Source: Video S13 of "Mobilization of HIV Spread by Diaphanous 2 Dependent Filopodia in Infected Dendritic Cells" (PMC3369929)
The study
The authors infect human dendritic cells, grown from blood monocytes, with fluorescent HIV and film them live to study filopodia (thin, actin-rich membrane extensions) and the passage of virus to CD4 T cells. They also test which actin regulators matter.

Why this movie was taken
It is part of the tests on Diaph2, a formin that regulates actin. Primary dendritic cells were transduced with a TRIPZ lentiviral vector carrying an shRNA against Diaph2, then infected with HIV iGFP. Green is GFP carried within the viral Gag protein, both diffuse in the cell body and in virus particles; grey is transmitted light (DIC). A small inset shows red (tRFP), marking cells that express the shRNA; the caption puts it at upper right, but in the frames it is at upper left. In the main view, the bottom left cell is transduced and the upper right cell is infected but untransduced. The caption does not say whether T cells are present. A single focal plane was filmed; the printed clock runs from about 1 to 59.5 s. Scale bar 10 µm.

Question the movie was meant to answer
Do the filopodia of an infected dendritic cell with the Diaph2 shRNA differ from those of an infected cell without it, and if so, how?

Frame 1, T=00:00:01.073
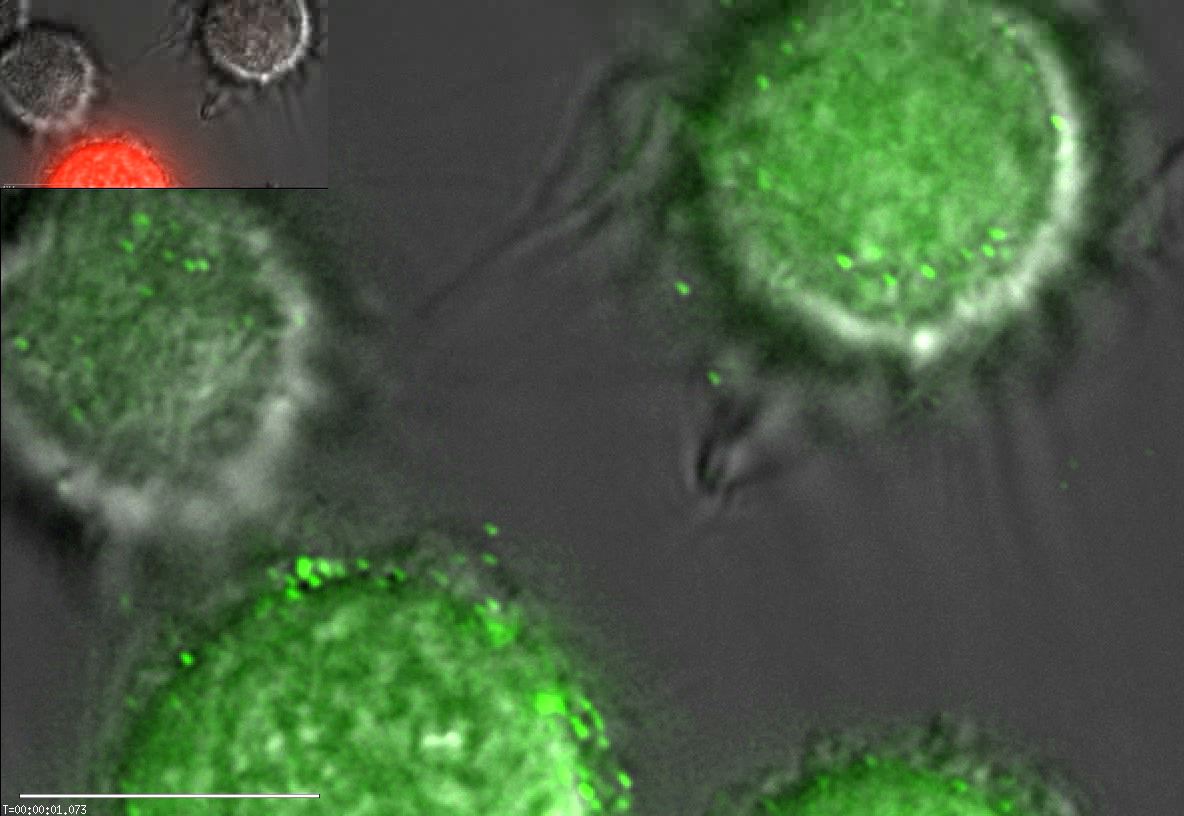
Dendritic cells probe their surroundings with filopodia, membrane fingers supported by bundled, unbranched actin filaments. In other cells, formins such as Diaph2 stay on the growing filament end and speed its elongation, while Arp2/3 builds branched networks. HIV Gag is made in the cytoplasm and assembles into particles at membranes, so Gag-iGFP reports both the diffuse pool and virus-sized or larger clusters. Filopodia carrying such particles could bring virus to T cells, and the experiment asks whether they need Diaph2.

Both compared cells are already producing or holding Gag, with diffuse signal and bright puncta. The untransduced cell has long extensions: one slender bundle reaches roughly 10 µm from its body, and a shorter one ends in a bent or folded tip. Two puncta lie off the body near the shorter extension, possibly on it. The tRFP-positive shRNA cell shows only a short, fuzzy fringe, with many puncta crowded along its margin and a few just beyond it. That fits reduced filopodial elongation with Gag still reaching the periphery, but tRFP reports shRNA expression, not Diaph2 loss, and one focal plane could miss extensions. A tRFP-negative neighbour has weaker Gag signal, from low expression or captured virus. Motion cannot yet be judged.

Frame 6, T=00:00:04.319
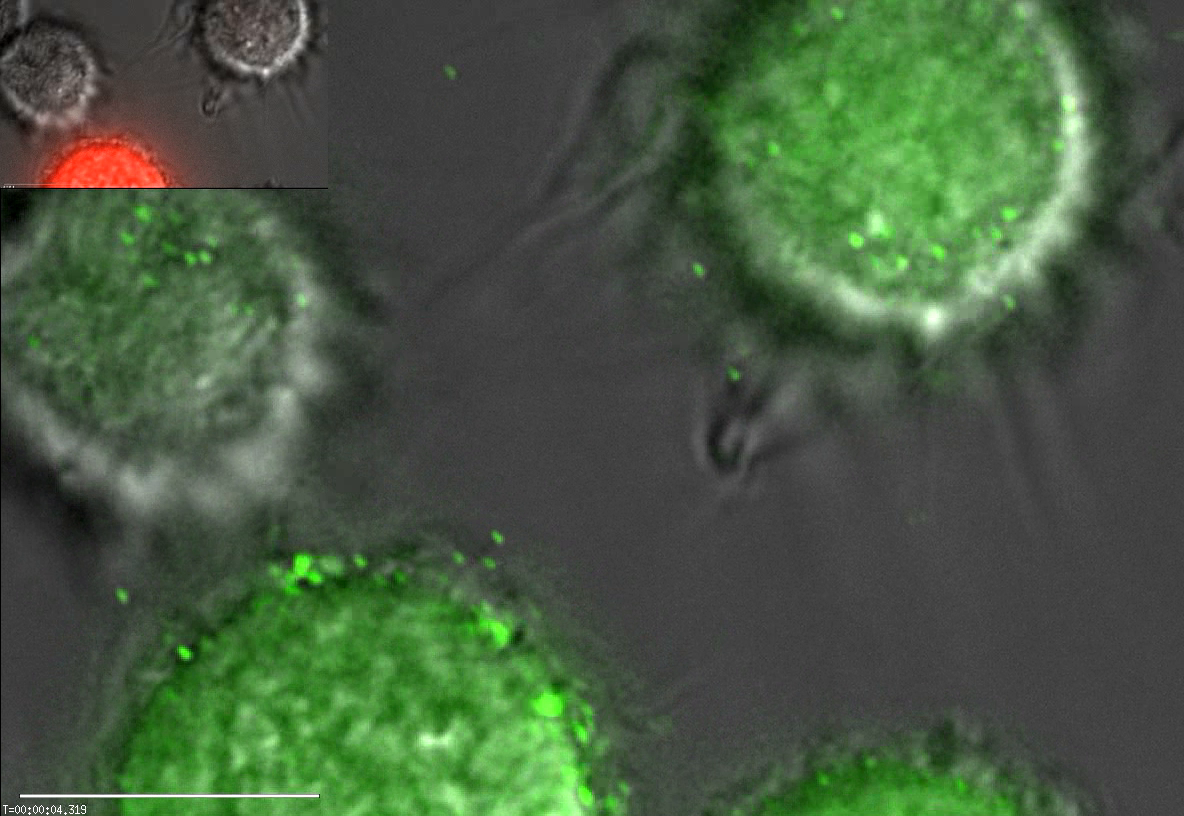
The untransduced cell keeps its long filopodia while its body shifts about 0.8 µm in 3 s, whereas the shRNA cell's body stays almost still, so whole-stage drift cannot explain the difference. This is fast for crawling and probably reflects a rounded, loosely held body swaying on flexible attachments. The shorter extension travels with the body while its tip closes from an open fork into a small loop. Bending or twisting of the bundle, or a tilt through the focal plane, could do this without actin assembly.

The Gag punctum beside this extension lags behind both body and extension, so it is not rigidly attached to them; it may be sliding, loosely tethered or free. The shRNA cell retains its short fringe and clustered marginal Gag. Puncta just outside it shift or brighten independently, consistent with flexible surface attachment or particles moving through focus. An isolated punctum appearing far from any body may be free virus. No filopodium clearly grows or retracts yet.

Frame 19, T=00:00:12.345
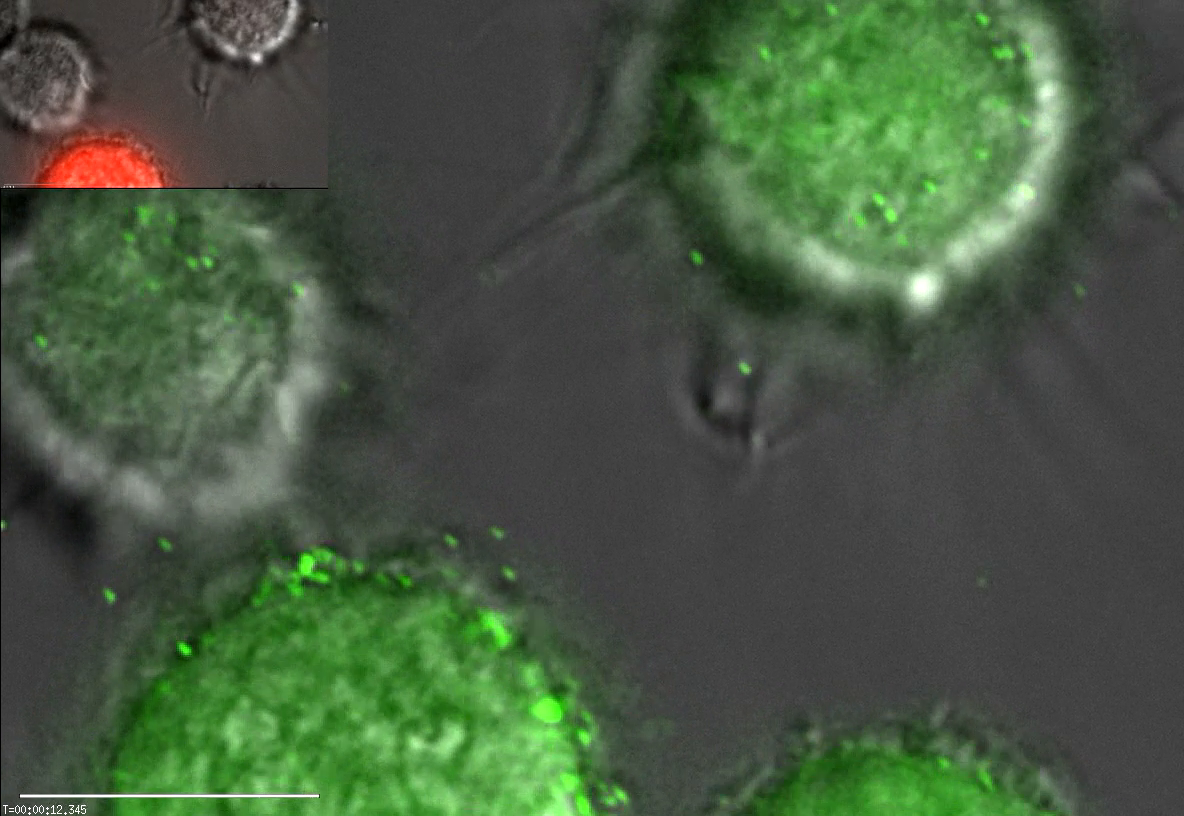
The untransduced cell sways or rolls as a unit while its filopodia bend with it. Its body moves about 1 µm, with a larger step in the last 1.6 s, and internal Gag puncta move less than the margin, with some leaving focus as others enter, which suggests rotation or tilting rather than crawling. The long bundle becomes straighter and sharper, then its visible part drops from about 10 to 6 µm within the last 1.6 s. In other cells filopodia extend at only about 0.05 µm/s [PMC5651867], so the outer part has probably left focus and not been taken apart. The hooked extension's loop widens; flexing and tilting explain this without invoking actin growth.

Gag puncta also appear briefly beyond this cell, one close to its margin and one about 5 µm farther out, probably on filopodia sweeping through focus, though attachment is not resolved. I should revise the isolated "free virus": it held position within about half a micron for 3 s before vanishing, too still for a freely diffusing virion, so it was probably tethered.

The shRNA cell again extends no long filopodium; Gag remains clustered in its short fringe, with small shifts among nearby puncta.

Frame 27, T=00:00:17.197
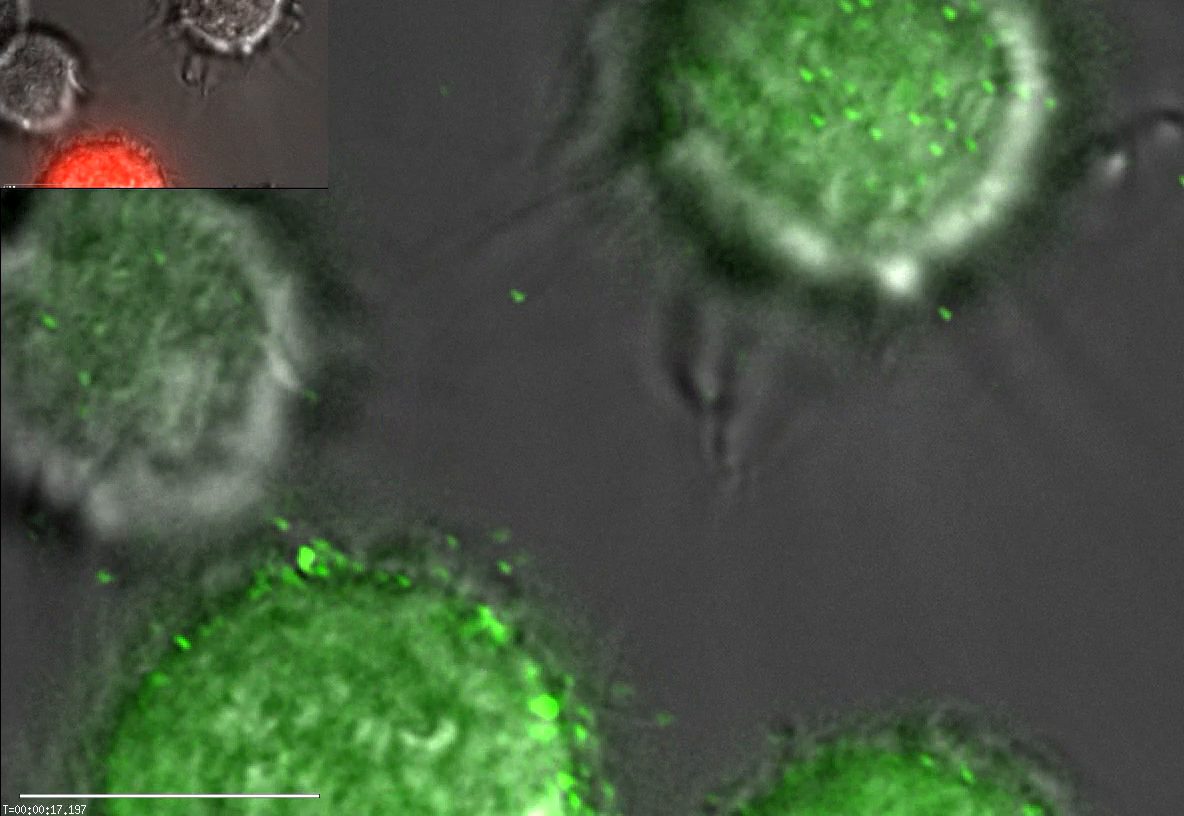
The untransduced cell keeps moving the same way, and its filopodia bend and change orientation with it. Its body moves nearly 1 µm and a fresh set of internal Gag puncta comes into focus, again pointing to rotation or tilting. The hooked extension narrows from a loop into a slender pair of strands, and its tip reaches 1-2 µm farther from the body over 5 s. That is several times faster than filopodia extend in other cells, so unbending is likelier than actin assembly, though growth is not excluded. Its Gag punctum fades, probably leaving focus. Another punctum brightens near the tip of the long bundle, then shifts off its visible line, so attachment there is doubtful.

The tRFP-negative neighbour also shifts about half a micron in much the same direction; fluid movement could push both loosely held bodies. The shRNA cell barely moves and keeps its short fringe with marginal Gag clusters. A faint punctum appears about 3 µm beyond it and persists, and by 17.2 s a very faint line runs from the fringe toward it, so this cell probably still holds out a thin filopodium.

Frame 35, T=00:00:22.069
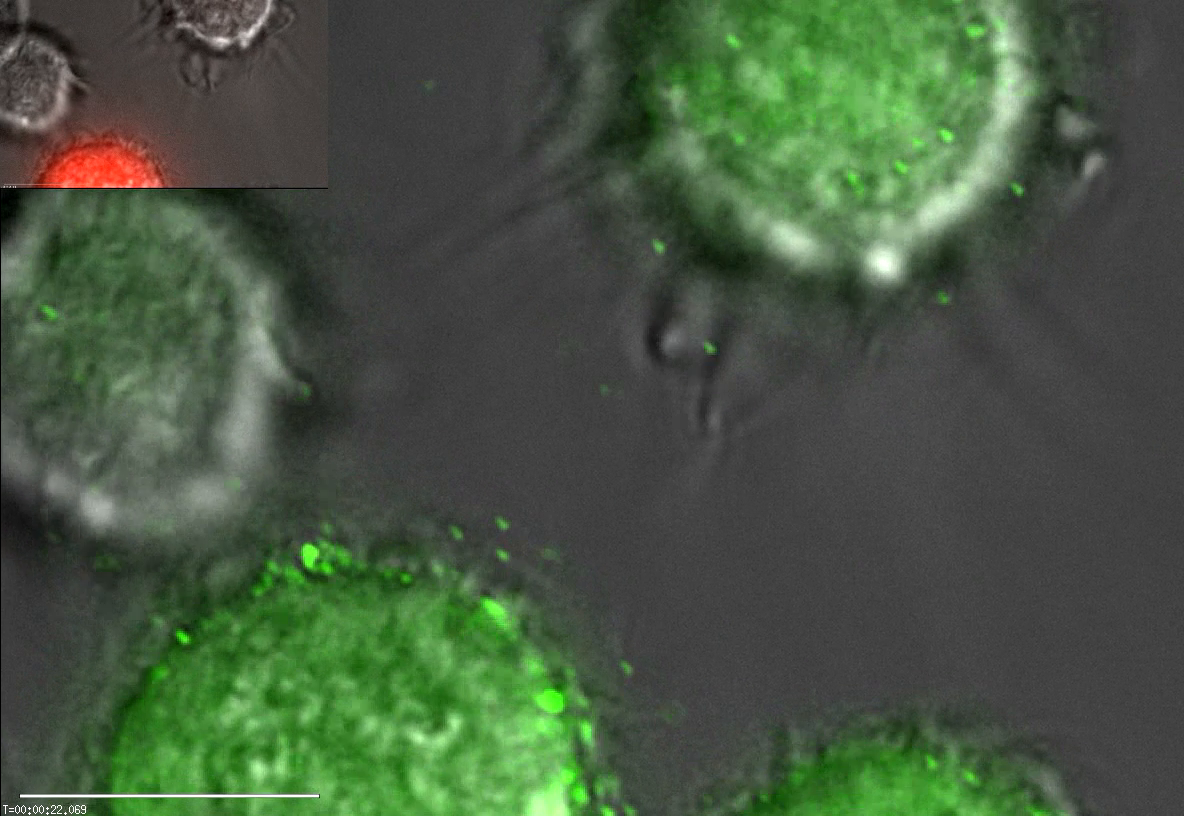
The untransduced cell's filopodia keep bending and folding, and its Gag puncta mostly move with them. The body travels a further 0.7 µm in the same direction and again swaps the internal puncta in focus, so it is drifting and rolling more than rocking to and fro. The hooked extension shortens by roughly a micron and re-forms its loop, so its earlier lengthening was probably unbending, as suspected. A Gag punctum brightens beside the loop as it re-forms, and another near the margin shifts with the body; both fit particles carried on the cell, though attachment is unresolved.

On this cell's outer flank, a further extension collapses from an outstretched strand into a compact pair of knobs close to the body, mainly within one 1.6 s step. Folding or tilting fits that speed better than actin disassembly, but rapid retraction remains possible.

The shRNA cell moves only about 0.2 µm and still shows no long filopodium beyond its short fringe. The faint line toward its outlying punctum shows again near 19 s, then both blur, and a second punctum about 2 µm beyond the margin sharpens and shifts. Thin filopodia slipping in and out of focus would look like this.

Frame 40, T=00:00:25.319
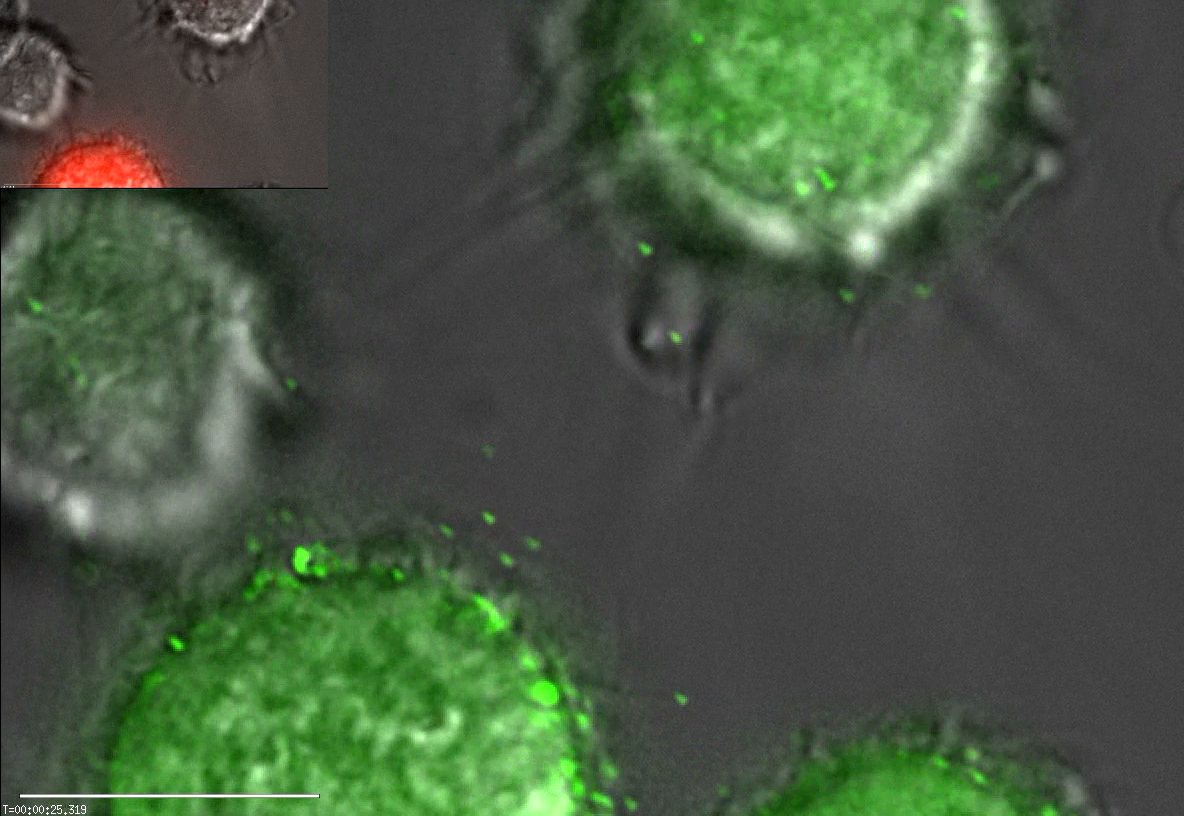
The untransduced cell's filopodia bend and reorient as its body drifts about 1 µm, and one of them now shows that the earlier collapse was not a full retraction. On the outer flank, a thin strand reappears running from the outermost knob back toward the body. This favours folding or tilting of a still-intact filopodium over actin disassembly. The hooked extension's tip lags behind the body, so the shaft is flexing. Its Gag punctum moves about 1.2 µm, from beside the loop to within it. Because the loop moves only about half as far, the particle may be sliding, swinging on a tether or lying at another depth.

The shRNA cell moves only about 0.2 µm, yet now shows its best evidence of a remaining filopodium. A blurred Gag punctum 3-4 µm beyond its margin sharpens while staying within about half a micron of its place, and a faint, thin shaft runs from the fringe out to it. A freely diffusing virion would not stay so confined, so the particle is probably held at the end of this filopodium. The shaft is far thinner and shorter than the untransduced cell's bundles.

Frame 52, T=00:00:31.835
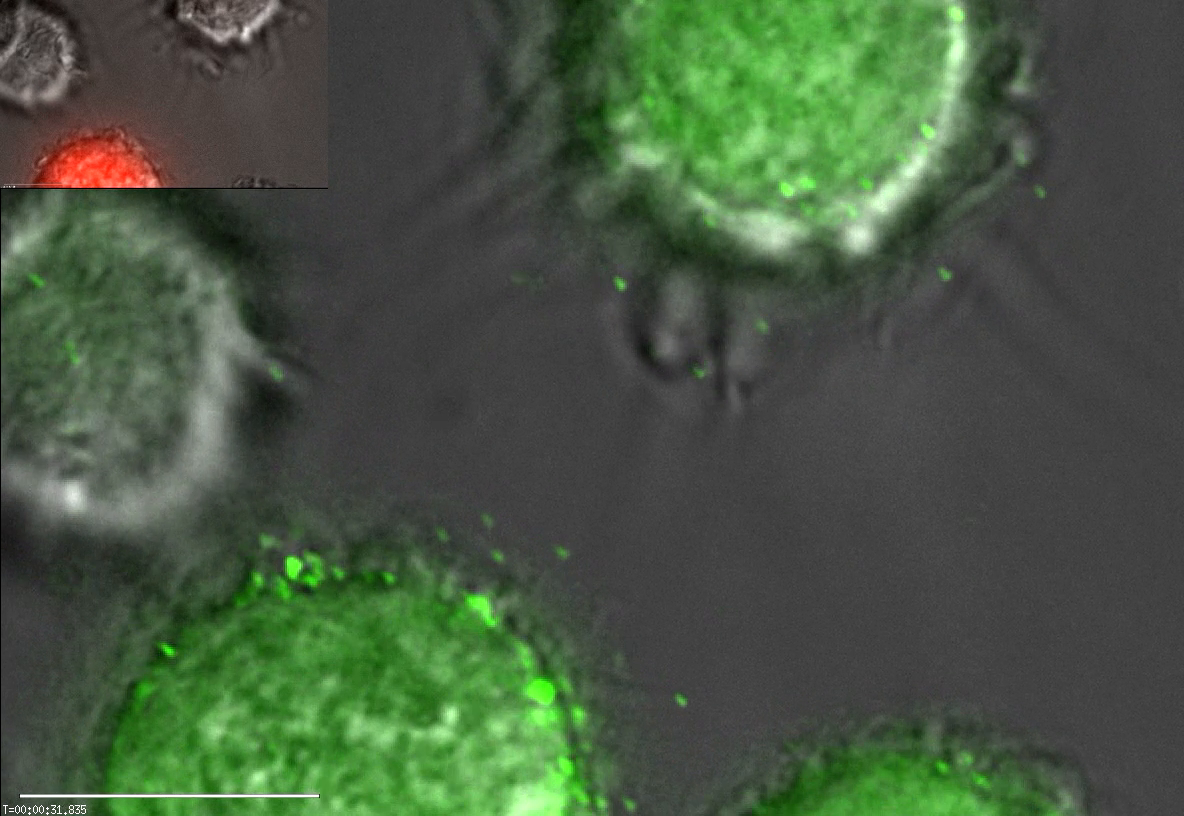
The untransduced cell's hooked extension pivots independently of its body. The body steps about 0.4 µm between 27 and 28.6 s, then nearly settles; over the next 3 s the extension swings roughly 1 µm the opposite way. A flexible shaft, probably pushed by fluid or tilting with the cell, could do this without actin growth, although active bending is possible. The Gag punctum within its loop shifts about 1.4 µm, partly sideways with the loop but also toward the adjoining strand, so loose tethering or sliding remains likelier than rigid attachment. On the outer flank, the filopodium shows more of its strand, strengthening the case that it had folded rather than disassembled.

The tRFP-negative neighbour's short pointed projection and the Gag punctum at its tip move together by about half a micron, supporting attachment. The shRNA cell keeps its short fringe and marginal Gag clusters, with little body movement. Its thin filopodium stays in view throughout, and the punctum at its end holds position within about 0.2 µm for 6.5 s. So this cell can keep a 3-4 µm, apparently virus-tipped filopodium steady.

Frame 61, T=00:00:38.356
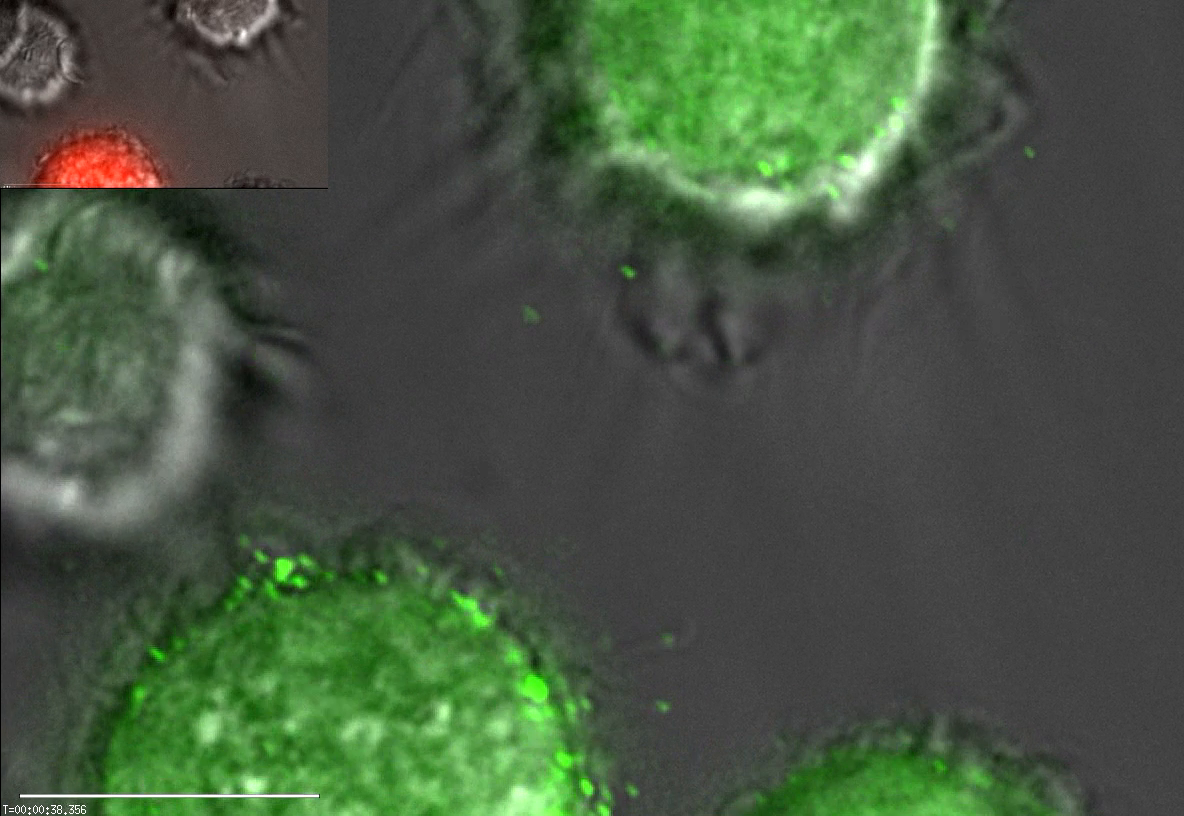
The untransduced cell's filopodia keep flexing, now with better evidence that they carry virus. Its body shifts about 1 µm, nearly all of it before 36.7 s. On the outer flank, the folded filopodium opens from knobs into a continuous bent strand, again favouring folding over disassembly, and a Gag punctum beside its bend moves about 1.4 µm with it at a nearly constant spacing, so it is probably attached. The punctum on the hooked extension's outer strand stays with that strand while the body moves away. The tRFP-negative neighbour spreads several fine filopodia where one projection was visible, perhaps through tilting into focus.

The shRNA cell barely moves and keeps its fringe, but a second faint strand now reaches toward another punctum 3-4 µm beyond its margin, which has drifted over 1 µm outward since 33.5 s. The punctum on the first thin filopodium shifts about 0.6 µm toward the cell, so that shaft is flexible too. Cells expressing the shRNA may therefore keep occasional thin filopodia, though this second strand's base is unresolved.

